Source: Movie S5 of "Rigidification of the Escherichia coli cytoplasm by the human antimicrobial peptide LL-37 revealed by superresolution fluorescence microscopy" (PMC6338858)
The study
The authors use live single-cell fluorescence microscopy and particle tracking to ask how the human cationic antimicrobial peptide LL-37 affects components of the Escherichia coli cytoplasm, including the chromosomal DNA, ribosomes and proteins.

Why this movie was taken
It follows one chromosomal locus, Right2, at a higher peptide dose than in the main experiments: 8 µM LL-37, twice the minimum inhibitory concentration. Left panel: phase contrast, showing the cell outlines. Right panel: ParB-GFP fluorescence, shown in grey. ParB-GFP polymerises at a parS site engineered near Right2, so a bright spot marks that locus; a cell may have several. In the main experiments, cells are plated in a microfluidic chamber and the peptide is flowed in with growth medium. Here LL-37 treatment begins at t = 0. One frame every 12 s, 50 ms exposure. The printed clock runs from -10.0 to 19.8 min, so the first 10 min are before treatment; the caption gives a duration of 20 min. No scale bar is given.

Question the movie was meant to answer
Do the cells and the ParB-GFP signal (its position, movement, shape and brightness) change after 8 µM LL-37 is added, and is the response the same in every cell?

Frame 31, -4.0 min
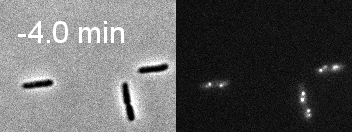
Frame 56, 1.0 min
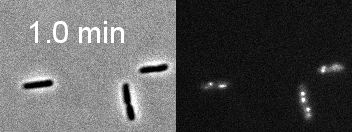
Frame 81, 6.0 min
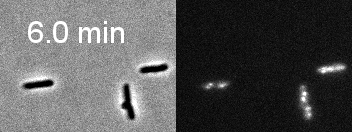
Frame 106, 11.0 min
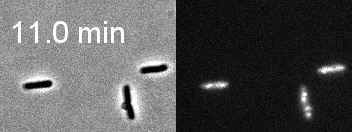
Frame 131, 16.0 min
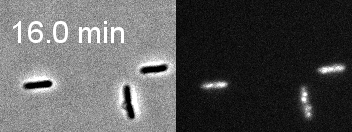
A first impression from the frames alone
ParB-GFP brightens and fills the gap between foci in a single frame step, and shortening starts only then. The kymograph across the gap shows a weak signal for about 17 min, then a sharp step between 7.0 and 7.2 min to a plateau that holds to the end, with no visible ramp. Whole-cell signal rises by about half and the separate foci give way to patchy signal. The earlier notes found that shortening starts only after this step. The abruptness suggests an all-or-none event, probably breach of the cytoplasmic membrane (inference). ParB leaving parS can fill the gap but should not raise total emission. Candidates for the extra signal are changed GFP photophysics, ionic conditions or pH, or an apparent gain if bright foci were clipped by the display scaling and so under-counted before they spread.

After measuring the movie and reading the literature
Green glow jumps when the peptide breaches bacteria
In two of three E. coli cells given a human antimicrobial peptide, the green light from a DNA-marking protein rose by half or more in one 12-second frame and filled the cell; in the one cell filmed with a leak dye, a smaller jump came in the frame where the dye first entered.

What cannot be tested comes first. The 8 µM movie shows no leak dye, so none of its three cells has an independent breach time, and nothing available identifies the source of the extra light.

LL-37 must cross two membranes to reach the chromosome. The source paper times the second breach with a dye, shows that marked loci then freeze, and adds that at twice the MIC some ParB-GFP spots dissolve into 'wider, dimmer' regions.

The observation is real. The isolated cell's total green signal rises 1.65-fold between frames 86 and 87, 16 times the usual scatter, and stays up; the gap doubles and nowhere clearly loses light. Steady background, few clipped pixels, near-linear display and different step frames per cell exclude clipping and rescaling. Two of three cells step in one frame; the dividing cell rises over almost three minutes and speaks against an all-or-none rule. The isolated cell also brightens weakly, slows and begins to shorten before its step.

Movie S1 supplies a dye test, in one cell at half the dose. Diffuse green light jumps in the frame Sytox Orange first appears, 89% complete while Sytox is at 10%, and this is the largest 5-frame step in that movie. A single-frame difference at frame 2, during drift, is slightly larger, and the later slow climb exceeds the step. In both stepping 8 µM cells, motion drops a further four- to sevenfold at the step, with noise controlled. I infer breach at about 80%.

Spread from dissolving foci fills the gap but cannot add light. In S1, clip-free rings round the foci do not brighten, so the gain there is diffuse, arguing against uniform GFP brightening. Focus fits at 8 µM rose, but clipping and diffuse light make them unreadable. Bleed-through from undocumented dye remains possible at 8 µM, since dye can stain leaky cells within 12 s; but such staining decays, whereas these plateaus hold. Flavin autofluorescence is known over hours, not seconds.

Figs 1, 2, S2, S7 and S11 do not plot this signal, and I found no mention of a gain. The nearest work is the source paper itself; abrupt optical changes at breach are known from the same laboratory. What is left as new is modest: a gain in total light, one-frame in two of three cells, coincident with dye entry in one of one. It could mark breach without dye, and it cautions against reading dissolved foci from images alone. Raw data, unlabelled cells and unfused GFP would decide the cause.

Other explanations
(a) Clipping, gamma, rescaling or focus: under 3%.
(b) Dissolution of foci alone, the authors' view: explains gap filling, not the net gain; about 5% alone, probably contributes.
(c) Sytox Orange bleed-through: dye in the S5 flow is not stated; the wide HQ525/50 filter may have been used, and dye can stain already leaky cells within 12 s (Fig. S11), so a one-frame step does not exclude it. Against: Sytox then decays markedly in S11 and S1 while the S5 plateaus stay flat; in S1 green leads Sytox and is anticorrelated later (r=-0.72). About 10%.
(d) Sudden autofluorescence (for example flavin oxidation): for, rod-filling gain and similar one-frame gains in A (9.9k) and B (11.0k), n=2; against, published stress autofluorescence takes hours (PMC6092379). About 15%.
(e) Uniform GFP brightening, including pH: S1 foci do not scale up; ordinary GFP has little headroom near neutral pH (established knowledge). About 15%.
(f) GFP maturation: too slow for 12 s (established knowledge), under 3%.

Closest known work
Nearest: PMC6338858 (source, opened). Same: breach timing, freezing, dissolution. Left as new: the gain in total green light, its one-frame speed in 2 of 3 cells, and its coincidence with first dye entry in 1 of 1 cell.
PMC5509375 (passages opened): same lab, LL-37; at breach Sytox enters abruptly, CellROX drops and resorufin jumps in a minority. Same kind of abrupt optical event; no ParB-GFP.
PMC13420454 (passages opened, preprint): LL-37 among 18 peptides and mimetics; inner-membrane permeabilisation to fluorescent proteins with growth arrest; no brightening found in passages read.
PMC6092379 (passages opened): green flavin autofluorescence under bactericidal stress, over hours.
PMC8880245 (passages opened): periplasmic GFP, different compartment.
PMC7403156 (passages opened): LL-37 and histone pores; no match in passages read.
PMC13391539 (search abstract only): pHluorin2 reports pH collapse on membrane damage.

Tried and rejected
Clipping, gamma, rescaling, focus and whole-field artefact: rejected. First S1 measurement used distant background and was biased; replaced by local background and a foci mask. Clipped-Gaussian foci fits are unreliable; replaced in S1 by clip-free annuli, not possible to separate in S5. Plain lag-5 correlation was confounded by brightness; replaced by a noise-corrected index and a dimmed control. Strict 'shortening only after the step' rejected for A. 'Every cell steps' rejected by C. Length changes at about -4.5 min in all three cells precede peptide and were not interpreted.

